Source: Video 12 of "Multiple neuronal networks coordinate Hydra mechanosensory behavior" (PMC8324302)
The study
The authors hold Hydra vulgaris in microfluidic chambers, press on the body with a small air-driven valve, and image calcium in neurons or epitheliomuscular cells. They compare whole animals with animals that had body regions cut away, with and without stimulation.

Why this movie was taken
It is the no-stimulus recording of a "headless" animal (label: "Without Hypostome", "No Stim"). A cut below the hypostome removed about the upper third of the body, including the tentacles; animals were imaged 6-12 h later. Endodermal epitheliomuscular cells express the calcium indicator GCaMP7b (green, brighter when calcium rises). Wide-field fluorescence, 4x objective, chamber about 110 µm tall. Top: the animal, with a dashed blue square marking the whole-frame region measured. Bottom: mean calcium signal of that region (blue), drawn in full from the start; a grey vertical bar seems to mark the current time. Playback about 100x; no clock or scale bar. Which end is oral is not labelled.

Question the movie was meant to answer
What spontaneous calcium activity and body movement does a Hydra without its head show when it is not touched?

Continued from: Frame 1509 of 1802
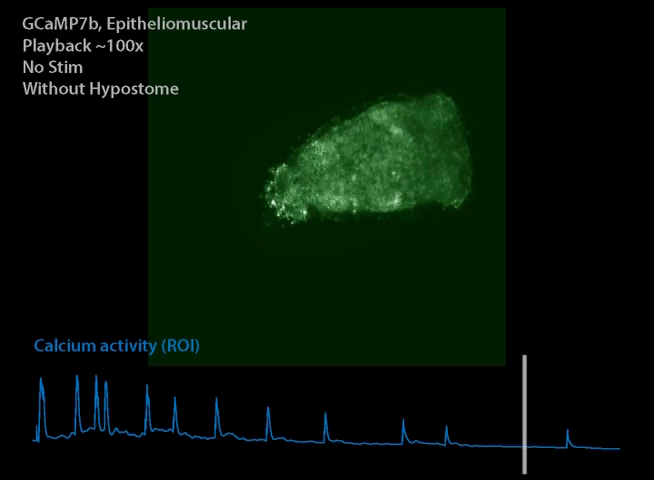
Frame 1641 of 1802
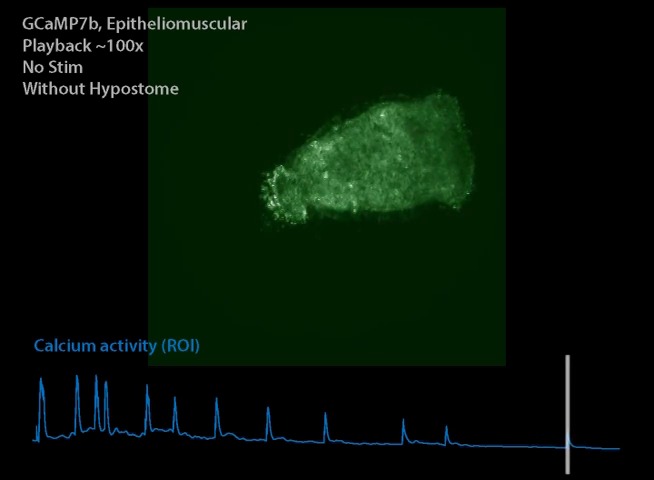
The headless Hydra reaches its twelfth trace peak after a pause more than half again as long as any before it. Bleaching cannot stretch that interval, so the drive that starts bursts has probably become rarer. Declining excitability after the cut, rundown in the chamber or ordinary variation between bursts could each explain this, and one animal cannot separate them.

The body gains only a few percent in length, so its slow relaxation has nearly finished and the wall sits close to its resting shape. Endodermal activity is down to pinpoints: the earlier margin and shoulder patches fade, one far corner brightens briefly, and isolated dots appear elsewhere without lighting their neighbours. The margin patches do not flare together again, which gives no support to my shared-drive idea. The body does not shorten during these flickers, again suggesting that they produce too little force to reshape it.

The twelfth burst has not visibly spread, since the narrow half and middle are still dim.

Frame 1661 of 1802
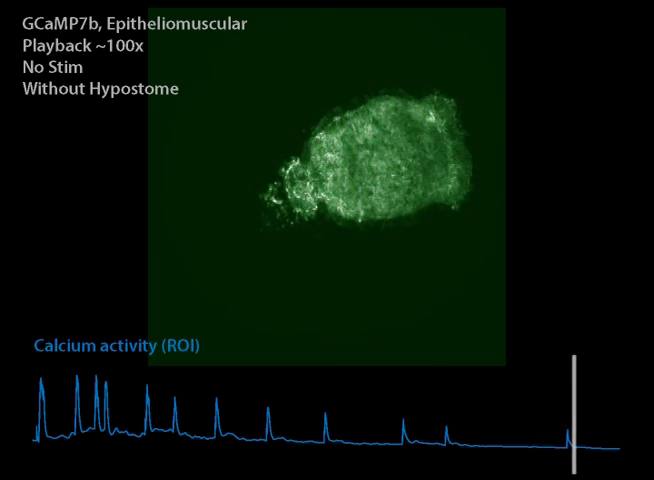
The headless Hydra fires its twelfth burst after its longest rest and still contracts firmly, so bursts have become rarer without an obvious loss of force. GCaMP7b saturates the narrow half and middle almost at once, and the body shortens by roughly a tenth and widens. It stays short as calcium falls, again probably through slowly relaxing ectoderm.

Recruitment ends at a ragged border, with only patches beyond it. Long rest has not restored the far broad end, which weakens my idea that a short pause limited the eleventh burst. Yet the first five bursts filled that end almost completely, so a wound that was badly coupled from the start does not explain it either. Drive or coupling there has probably been lost during the recording; bleaching could exaggerate this by keeping weak cells below saturation.

Calcium clears patchily, lingering longest in the narrow half and at paired sites near opposite margins, which could belong to one circular ring. One far corner stays brighter than before the burst, so local activity again outlasts it. The tip lobe pinches off unsaturated and retreats, leaving specks behind that are probably mucus or shed cells from a weak attachment.

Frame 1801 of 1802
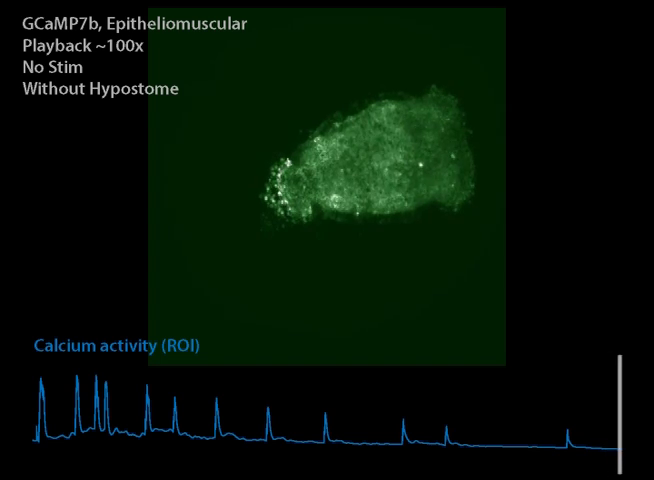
The headless Hydra ends the recording at rest, recovering from its twelfth burst with no thirteenth. GCaMP7b fades across the narrow half and middle, and the far-corner afterglow goes too. The body then slowly loses its rounded shape and tapers toward the narrow end, gaining only about 5% in length, probably because ectoderm relaxes and gut fluid redistributes.

Endodermal firing stays minute, with only a very slight rise in the trace where earlier bursts were followed by a clear local hump. Late on, a pinpoint in the middle and a fainter one near the far end brighten alone, and small patches on opposite sides of the column may brighten with them. The rim of the reopened lobe brightens for a while into a crescent and moves toward the specks, which stay where they were, outside it. The crescent is therefore probably attached basal tissue, and the specks material left on the surface, such as mucus or shed cells.

Overall, without its head or touch, this animal still started twelve bursts and contracted repeatedly, so the oral nerve cluster is not required for either. Bursts became sparser, but one animal cannot show whether head removal caused that.

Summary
Hydra's body wall is its muscle. From other work, ectodermal fibres shorten the body, circular endodermal fibres narrow it, and nerves and gap junctions coordinate both; contraction bursts are paced from the peduncle [PMC3882753]. Here only endodermal calcium is reported. The headless animal produced twelve body-scale calcium bursts, peaking near frames 29, 137, 197, 225, 357, 437, 565, 725, 901, 1141, 1273 and 1645; a weak rise at frame 13 preceded the first. If this recording is timed like its stimulated counterpart, whose 20 and 80 min stimulus marks imply about 100 min in all, one frame is about 3.3 s. Pauses then ran from about 1.5 min (28 frames) to 20 min (372 frames), irregular but mostly lengthening. Calcium rose quickly and fell more slowly. Most bursts shortened the body by 9-16%, outlasting the calcium, probably through unlabelled ectoderm; the third, fourth and eleventh added little because the body was still short. Bursts 2-4 filled about 90% of the visible body to display saturation, the last two under half. Smaller endodermal groups fired between bursts, often in a hump 25-45 frames after one. By the end mainly pinpoints fired, and the animal rested (frame 1801) as a short, tapered body.

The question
The movie answers this clearly for this animal. Untouched, it showed two kinds of endodermal activity: recurring bursts recruiting much of the body wall, with contraction (frames 45, 365, 581, 737, 1149, 1661), and local flares between bursts with little obvious movement (frames 133, 345, 449, 1133, 1509). The eleventh burst stopped partway along the body (frame 1281). The oral nerve cluster is therefore not required for either kind. The study's intact, untouched recording of the same frame count gives about 60 trace peaks by the same measure, so this headless animal was far less active; with one animal each, this is a comparison and not a proof. A headless animal recorded in peduncle neurons shows about 13-15 events, a similar rate, which fits bursts paced from the foot end. Neurons and ectoderm were not imaged here, so the initiating cells remain unknown.

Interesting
First, the far broad end dropped out of the bursts during the recording. Bursts 1-5 filled it almost completely, the sixth hardly raised it, and it was weak in the last ones (frames 913, 1281, 1661), although its corners still fired locally. Drive or coupling there may fade, perhaps as the presumed cut end heals. Confidence is moderate for the pattern, since bleaching can exaggerate it, and low for the cause. Mark the wound, image neurons and muscle together, and repeat without display saturation.

Second, after several bursts calcium cleared and then local groups fired again, as a waist band (frames 369-385, relit near 469), at paired margins (near 760, 1177, 1299) or across the far end (near 605). Confidence is high that these are new flares, moderate for a ring of circular fibres, and low for squeezing. Endodermal nerves or rebound excitability could drive them. Track local diameter and gut beads against calcium, with endodermal neurons labelled.

Third, bursts and local firing became sparser together. The intact recording also slowed, its median gap growing from about 20 to about 50 frames, so slowing is not a sign of head loss by itself. Confidence is high for the decline; light, confinement or time in the chamber could cause it. Compare intact and headless animals under different light doses and chamber times.

